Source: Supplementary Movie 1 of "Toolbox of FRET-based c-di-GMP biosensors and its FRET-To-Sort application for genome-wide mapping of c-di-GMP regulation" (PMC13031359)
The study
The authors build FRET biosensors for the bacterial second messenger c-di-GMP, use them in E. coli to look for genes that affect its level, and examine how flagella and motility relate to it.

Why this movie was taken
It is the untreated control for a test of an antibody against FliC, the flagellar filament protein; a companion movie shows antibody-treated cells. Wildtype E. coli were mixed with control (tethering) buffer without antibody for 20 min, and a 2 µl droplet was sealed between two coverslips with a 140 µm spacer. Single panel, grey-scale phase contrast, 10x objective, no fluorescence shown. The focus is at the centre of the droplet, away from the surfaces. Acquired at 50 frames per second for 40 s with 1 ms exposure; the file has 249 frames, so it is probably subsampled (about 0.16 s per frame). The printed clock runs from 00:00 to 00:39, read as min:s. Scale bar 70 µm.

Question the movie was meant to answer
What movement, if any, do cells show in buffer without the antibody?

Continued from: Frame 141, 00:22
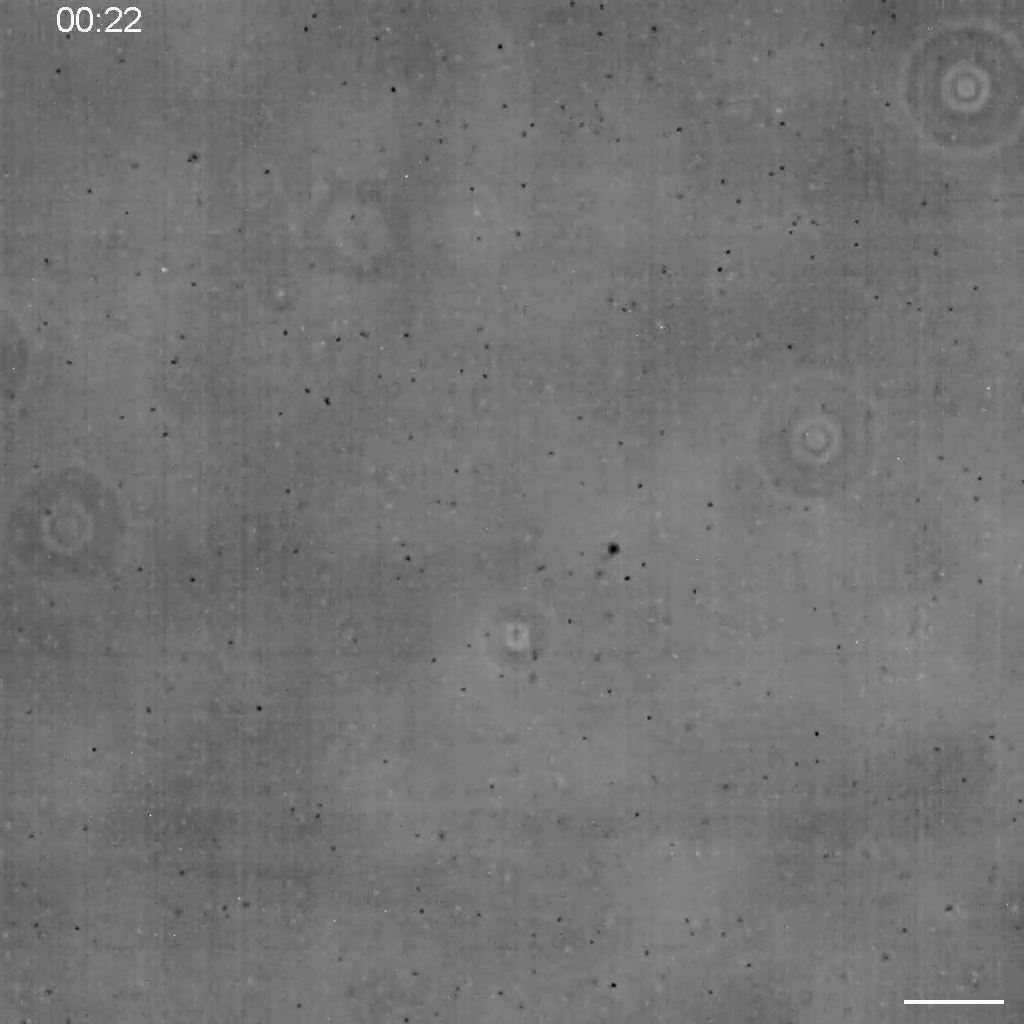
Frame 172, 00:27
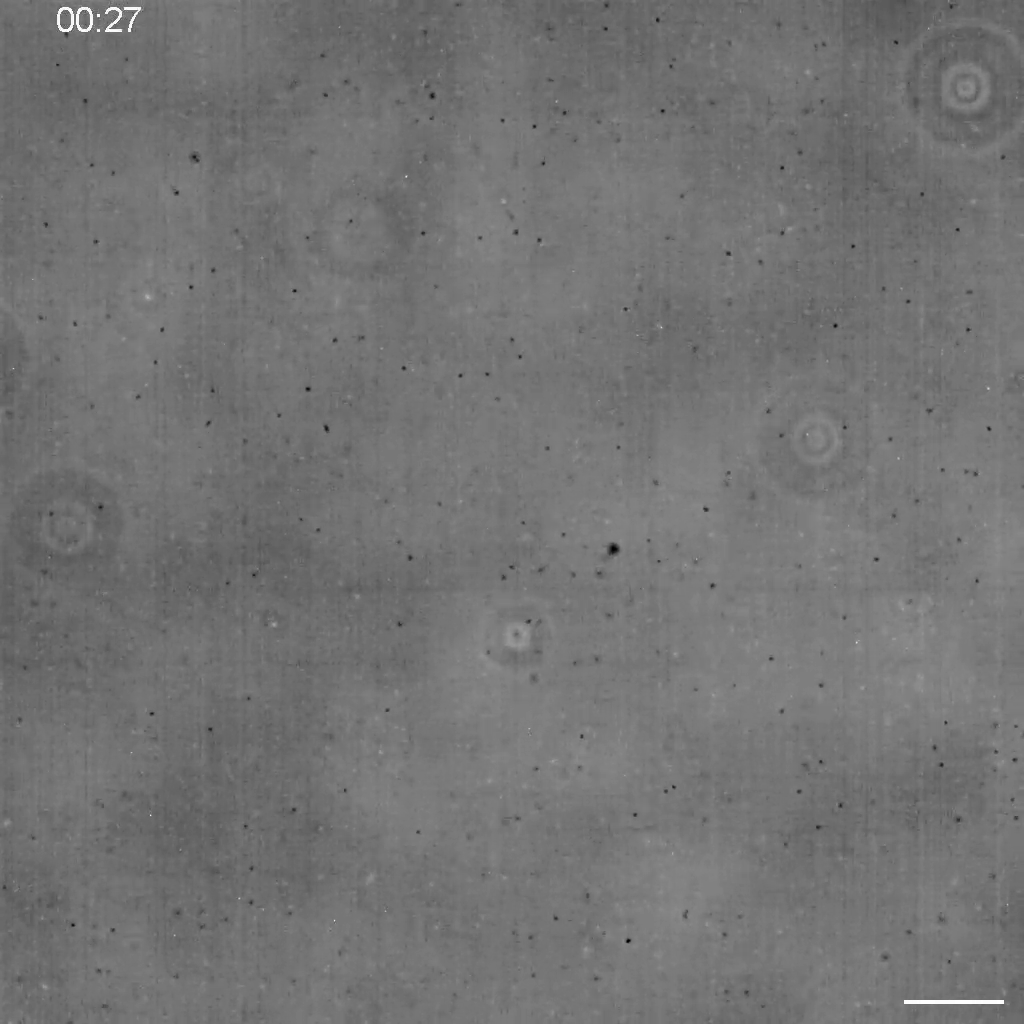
The flagellar motors still drive swimming at about 27 s, while about a third of the specks move with no useful thrust. A long dark body left of centre, the one whose course bent earlier, advances about 19 µm at a slow and uneven 4 µm/s on average. Its long axis swings from one tilt to another, through about a right angle in roughly 3 s, while its path stays nearly straight. That suggests it wobbles or rolls, perhaps because its bundle pushes off-axis or because it is two joined cells whose filaments pull unequally.

The nearly stationary speck beside it shifts only 1 to 2 µm as their separation grows from about 15 to 31 µm, so the two did not stick and local flow is not carrying both. Several other specks also shift by only about 1 to 3 µm, consistent with cells lacking working bundles, though some may be debris.

One swimmer not far away turns back on its course within about 0.3 s at about 27 s, without another cell beside it, and then runs on. A turn that fast is probably a tumble. No growing clumps appear.

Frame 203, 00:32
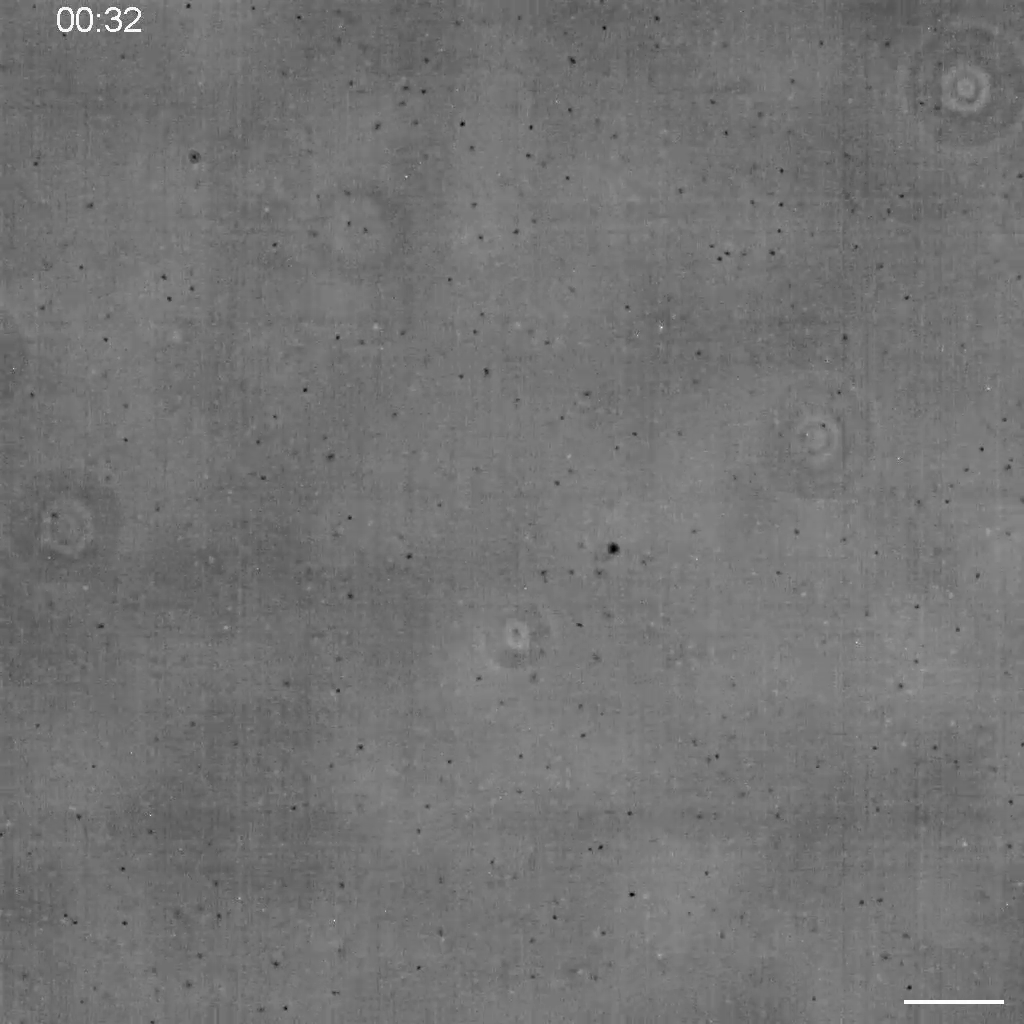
The motors still produce thrust at about 32 s, so cells show no general loss of motility in the plain buffer. In the lower left, one cell keeps almost the same heading for the whole interval, covering about 29 µm in fairly even steps, or roughly 6 µm/s, then fades as if leaving the focal plane. A cell not far from it ends within about 2 µm of where it began, so self-propulsion explains the difference better than flow. Faster cells nearby cover more than 90 µm at about 20 µm/s.

The long body left of centre continues on its course, adding about 20 µm at 4 µm/s. Its distance from the nearly stationary speck grows from about 30 to 50 µm. Its persistently slow pace fits a lasting handicap, such as high drag or an off-axis bundle, better than progressive motor failure.

Sharp turns continue. At about 31 s a dark swimmer comes down, nearly stops for about half a second and leaves upward on a heading changed by more than 90°, as a cell would when its bundle comes apart and re-forms. Small groups are loose and no larger clumps have built up.

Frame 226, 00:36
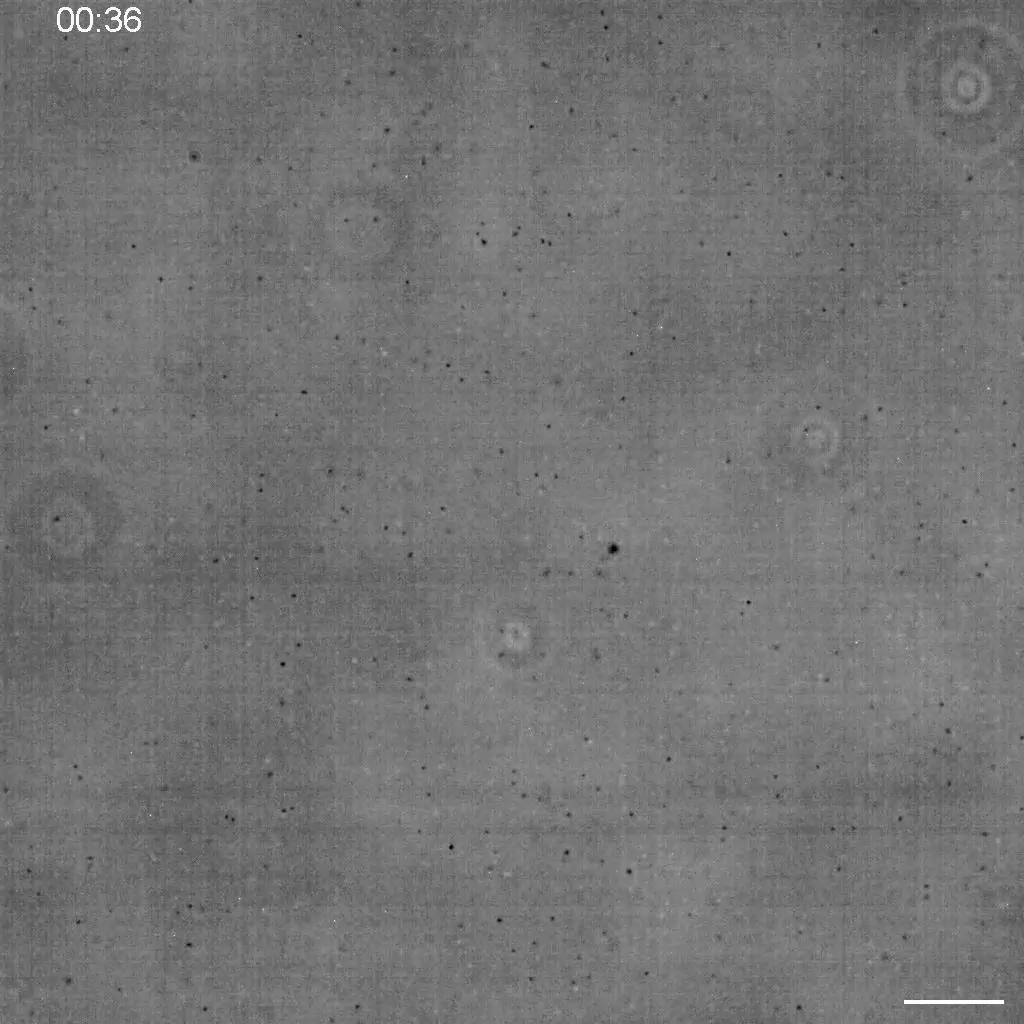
Flagellar bundles still drive sustained runs at about 36 s, close to the end of the recording. One cell left of centre covers about 60 µm in roughly 3.7 s, near 16 µm/s and in fairly even steps along a gently bending path. It passes within about 20 to 25 µm of the long, slow body followed before. Typical swimming speed, about 13 µm/s, and the share of swimmers match those 20 and 30 s earlier, so neither the motors nor their proton supply show signs of running down in the sealed droplet. A dark cell or small cluster below it swims a different way at about 9 µm/s.

The long body goes on but adds only about 10 µm, near 3 µm/s; changing tilt or depth could explain this slower stretch as well as weaker thrust. Two specks nearby shift only 1 to 3 µm, so flow is not carrying the swimmers.

In the lower left one cell slows at about 33 s and then runs back almost the way it came, probably after a tumble. No growing clumps appear.

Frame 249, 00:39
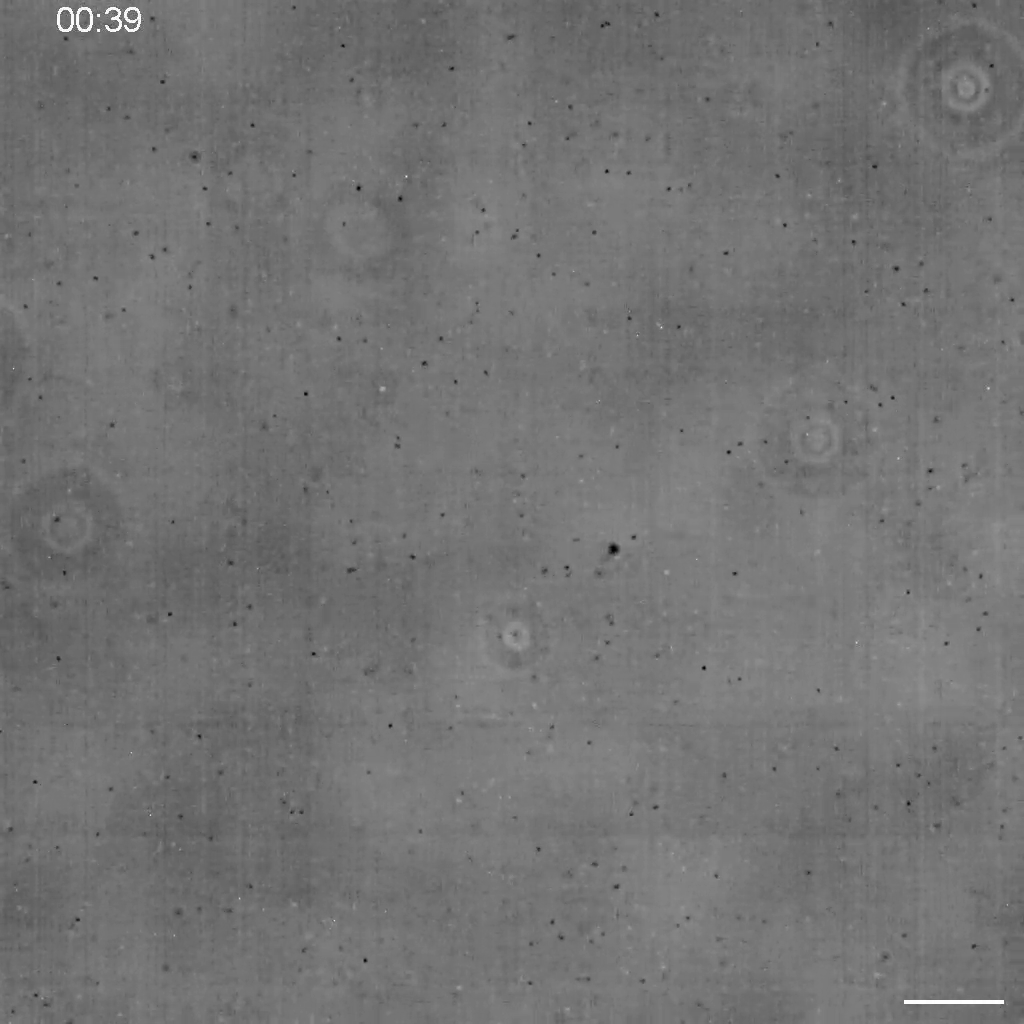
Flagellar motors still drive ordinary runs to the end of the recording, at about 39 s. In the lower left, three cells cover roughly 70, 60 and 50 µm in about 3.7 s, or 20, 16 and 14 µm/s, in fairly even steps. The slowest of these bends its path gradually by about 45° without a visible pause, which fits a curved run under an intact bundle better than a tumble. Another cell nearby shows the contrast: at about 37 s it slows, swings through about 130° within half a second and speeds up again, as expected of a tumble. A fourth cell goes down and to the right over the last second or so, and another creeps only about 6 µm, so flow does not explain the movement. A slower dark cell moves about 20 µm and then fades, probably leaving the focal plane.

For this control, cells in plain buffer swim singly, with straight runs broken by sharp turns and without lasting loss of speed or growing clumps, while about a third of the specks hardly move. That gives the baseline for judging the FliC antibody. Tumbles occur, but their true frequency is undercounted here, and the movie does not report c-di-GMP.

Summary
Wildtype E. coli swim when proton-driven motors rotate helical FliC filaments; in other work, counterclockwise rotation bundles them into a run and clockwise switches cause tumbles (PMC12173490). Filaments are invisible here, so their action is inferred from cell paths.

Swimming is evident by 00:01 and continues to 00:39. At any moment somewhat over four in ten of the specks that can be followed move faster than 8 µm/s, typically at about 13 µm/s and up to about 25 µm/s, on headings spread in all directions. These values stay level through the recording, so motors show no run-down. Runs are mostly straight or gently curved, broken by sharp turns, for example at about 00:08, 00:15, 00:27 and 00:37, which are probably tumbles. Some bodies sharpen and blur, especially around 00:16, probably as they swim through the focal plane.

About a third of the specks hardly move. Several keep their places from 00:00 to 00:39, wandering roughly 3-10 µm, about what diffusion allows, which rules out appreciable bulk flow. Cells pass one another without building clumps.

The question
Without antibody, many cells swim singly in runs and sharp turns, in different directions, at up to roughly 25 µm/s, while about a third of the specks only jiggle or creep. The movie answers this clearly: 00:16 and 00:17 show the runs best, 00:36 and 00:39 show that they last, and the nearly stationary cells exclude flow. In the companion antibody movie, almost nothing moves faster than 5 µm/s, so the swimming seen here is what the antibody removes.

How cells move is only partly answered. True three-dimensional speed is not resolved, fast swimmers leave the focal plane soonest, and tumbles are undercounted at this frame spacing and when a turn carries a cell out of focus. c-di-GMP is not reported here.

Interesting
First, the persistent non-swimmers could be cells that lack flagella, have sheared filaments or have braked motors, perhaps through high c-di-GMP and YcgR (PMC10140304). I am fairly sure those that jiggle lack thrust, but the cause is a guess, and the few that do not even jiggle are probably debris. Filament staining with c-di-GMP FRET in the same cells, plus a ycgR mutant, would separate these.

Second, a long body can be followed from 00:00 to about 00:37, swimming at only about 3-6 µm/s on a slowly curving path; around 00:22-00:27 its axis swings while its course is nearly straight. It may be a predivisional cell or joined pair with an off-axis bundle; I am moderately sure of the wobble, not the cause. High-magnification imaging with labelled filaments would test this.

Third, swimmers change heading by only about 10° in a typical half second, and few such steps exceed 45°, whereas wildtype cells in other work tumble about once a second. Missed tumbles could explain the difference, so reduced tumbling is only a possibility. Three-dimensional tracking of the full 50 frames per second data, alongside a non-tumbling cheY mutant, would decide.

